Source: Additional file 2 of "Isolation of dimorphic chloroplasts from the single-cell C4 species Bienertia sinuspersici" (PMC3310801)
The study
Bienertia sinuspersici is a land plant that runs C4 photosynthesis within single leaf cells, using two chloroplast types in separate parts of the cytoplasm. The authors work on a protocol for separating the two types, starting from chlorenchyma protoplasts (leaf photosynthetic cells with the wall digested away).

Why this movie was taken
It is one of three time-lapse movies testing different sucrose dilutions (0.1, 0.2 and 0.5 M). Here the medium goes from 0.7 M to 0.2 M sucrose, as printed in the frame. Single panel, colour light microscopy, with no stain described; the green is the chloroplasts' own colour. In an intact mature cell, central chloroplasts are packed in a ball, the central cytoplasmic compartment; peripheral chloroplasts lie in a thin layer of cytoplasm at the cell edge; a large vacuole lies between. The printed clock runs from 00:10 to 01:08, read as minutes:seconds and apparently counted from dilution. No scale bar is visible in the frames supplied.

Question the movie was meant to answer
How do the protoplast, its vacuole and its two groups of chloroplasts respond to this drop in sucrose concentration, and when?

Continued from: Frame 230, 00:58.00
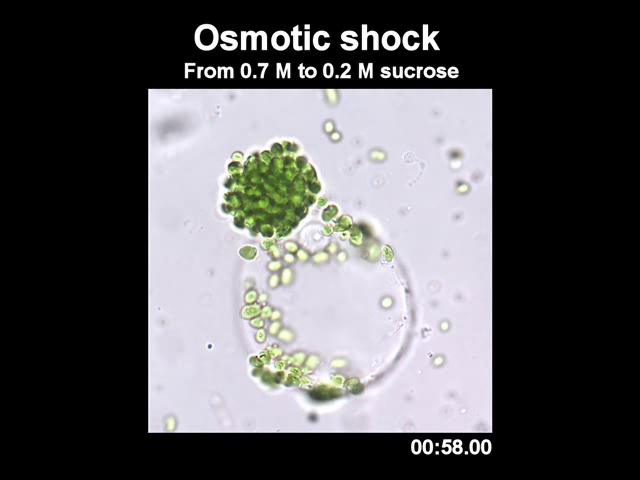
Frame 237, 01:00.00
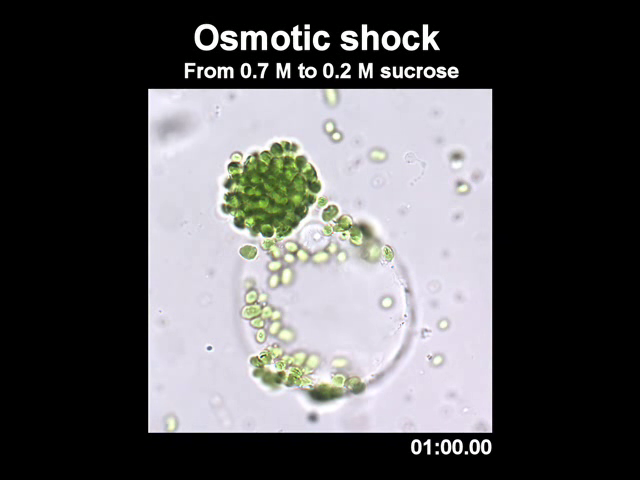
The ruptured protoplast stays at rest. Its vacuole keeps the same width, and the exposed peripheral chloroplasts and the clear body beside them hold their places while a few loose chloroplasts outside still drift slightly. Any net water movement across the tonoplast must therefore be too slow to measure over two seconds.

The central chloroplast ball keeps its size and sheds nothing. The faint shift of its outer chloroplasts that I noted at 58 seconds hasn't continued as a clear turn, so it was probably brief settling or a focus change rather than sustained rolling.

Several peripheral chloroplasts near the upper torn end have uneven green contents, with paler areas to one side. This might reflect stroma swelling around the thylakoids in dilute medium, but tilt or starch could look similar. Their appearance doesn't change over this interval, and none visibly bursts.

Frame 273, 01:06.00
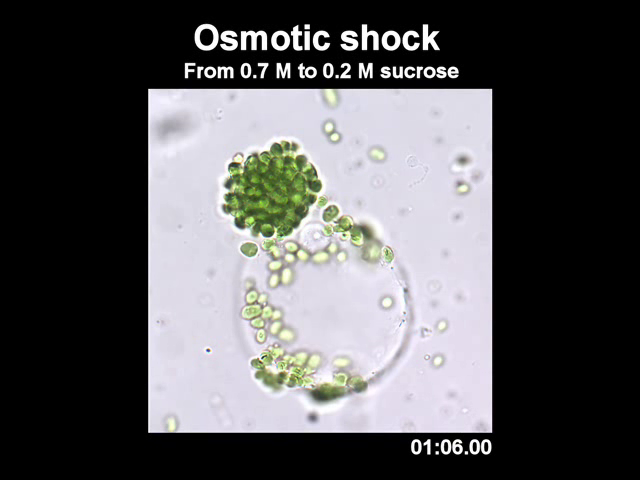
The ruptured protoplast is still nearly settled, but its cortex hasn't completely stopped creeping. Over six seconds the chloroplasts of the lower cortical clump slip by about 1% of the vacuole's width along the rim, away from the gap, while the exposed peripheral chloroplasts nearby stay put. Residual tension in attached cytoplasm or membrane probably drives this, although gentle flow could contribute.

The lone chloroplast beside the gap moves nearly 2% of that width toward the central ball, without following the drift of most loose bodies. It may be tethered by cytoplasm, or merely drifting locally.

The vacuole shows no swelling, and its clear space still favours an intact tonoplast. Its far rim comes in by slightly less than 1%, and this slow creep has gone one way since 46 seconds, adding up to about 2% of the vacuole's width. A slow solute or water leak could do this, and so could the cortex tightening. The central chloroplasts remain a cohesive ball, about 44 seconds after the plasma membrane opened, so this dilution has separated much of the two chloroplast populations without visibly dispersing either.

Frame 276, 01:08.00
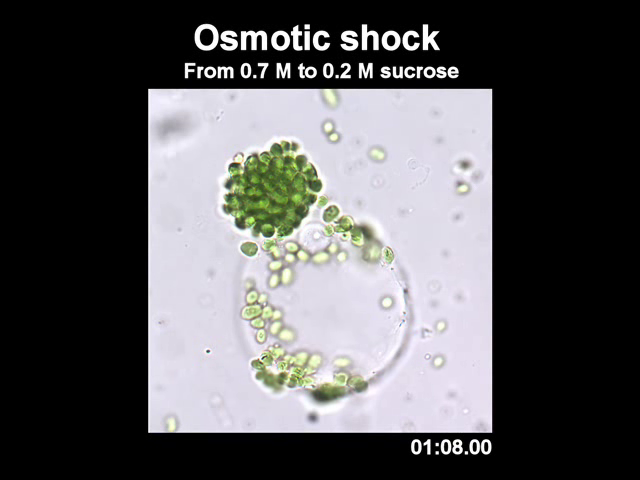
The ruptured protoplast ends the movie nearly at rest. Its vacuole, exposed peripheral chloroplasts and central chloroplast ball all hold their places over these two seconds, while a few loose bodies in the medium still drift slightly. The lower cortical clump and the lone chloroplast beside the gap move by less than half a per cent of the vacuole's width, in the same directions as before, so the creep I noted at 01:06 may be continuing, but very slowly.

The plasma membrane was therefore the weak point, opening between 20 and 22 seconds into the dilution. The vacuole then probably swelled and pushed the central compartment out within roughly ten seconds, kept enlarging until about 38 seconds, and narrowed slightly from 44 seconds. About 46 seconds after rupture, the ball remains cohesive and sheds nothing, probably held by surviving cytoskeleton and dense cytoplasm. The peripheral chloroplasts remain around a clear vacuole, consistent with an intact tonoplast. The late narrowing leaves room for a slow leak, and the movie can't show whether that membrane would fail later or whether the chloroplasts still function.

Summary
This chlorenchyma protoplast divides C4 work between peripheral chloroplasts and a central chloroplast ball, with the vacuole between them. Without a wall, dilution drives water inward. From 00:10 to 00:20 the cell swelled slowly but steadily, by about 3% in diameter, or roughly 9% in volume. By 00:22 its cortex had torn open, so the plasma membrane had almost certainly ruptured.

The vacuole then probably swelled. It pushed the central ball outward, almost completely by 00:30, while the torn cortex recoiled. Swelling went on as the extrusion slowed, until about 00:38. The remnant containing the vacuole was then roughly a third wider than the original cell, though some flattening may contribute. By 00:44 the far and lower rims had moved inward, narrowing the remnant by about 4%, partly perhaps through a focus change at that moment. A slow creep took off another 2% or so by 01:08. Meanwhile the vacuole's exposed edge edged further into the gap until about 00:48.

The ball is about a fifth to a quarter wider at 00:38 than at 00:22, approaches 30% wider by 00:44, and changes little afterward. It stays cohesive through 01:08, probably held by surviving cytoskeleton and cytoplasm, while peripheral chloroplasts remain around the vacuole.

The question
The movie answers the question partly. The protoplast's response and timing are clear: it is closed at 00:20, torn at 00:22, and has almost fully extruded its central compartment by 00:30. The two chloroplast groups also separate clearly. The central ball leaves as a unit and the peripheral chloroplasts stay on the vacuole, in nearly the same arrangement at 00:50 and 01:08.

The vacuole's response is less certain. Its clear space, rounded edge and undispersed chloroplasts indicate that it enlarged and did not collapse, and the faint smooth edge outside the exposed chloroplasts is probably the tonoplast. In the companion 0.1 M movie, a bare tonoplast is plainly visible after rupture and the vacuole then shrinks markedly, so the small late narrowing here may be a milder form of the same leak; tightening of the torn cortex would also fit. One cell, with no frames before 00:10, can't show the typical timing, later vacuole failure or chloroplast function.

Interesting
1. The central ball widens by a quarter or more around its release, yet keeps together. The ball also widens after rupture in the 0.1 M movie. Chloroplasts may swell, their packing may relax, or the ball may flatten; focus also contributes. I am fairly sure of the widening, not its cause. Confocal volumes of the ball and single chloroplasts, with and without microtubule or actin drugs, would separate these.

2. The tonoplast apparently outlasts the plasma membrane, and peripheral chloroplasts stay on the vacuole. Osmotic lysis of grape protoplasts likewise releases intact vacuoles (PMC2830944). Here it could mean greater membrane reserve and persistent cytoplasmic tethers. I am moderately confident. A tonoplast marker with a vacuolar dye would test integrity, and dye loss after 00:42 would show a leak; cytoskeletal drugs would test tethering.

3. A clear, round body lies between the ball and vacuole from about 00:30 to the end, with a bright centre that is plain from about 00:46. It may be the nucleus with its nucleolus; in developing *Bienertia* cells whose central compartment touches a wall, the nucleus usually lies beside it (PMC4861011). That would mean the nucleus stays near the central compartment during extrusion. It may instead be a membrane vesicle. My confidence in its identity is low. A DNA stain and a membrane dye would distinguish them.

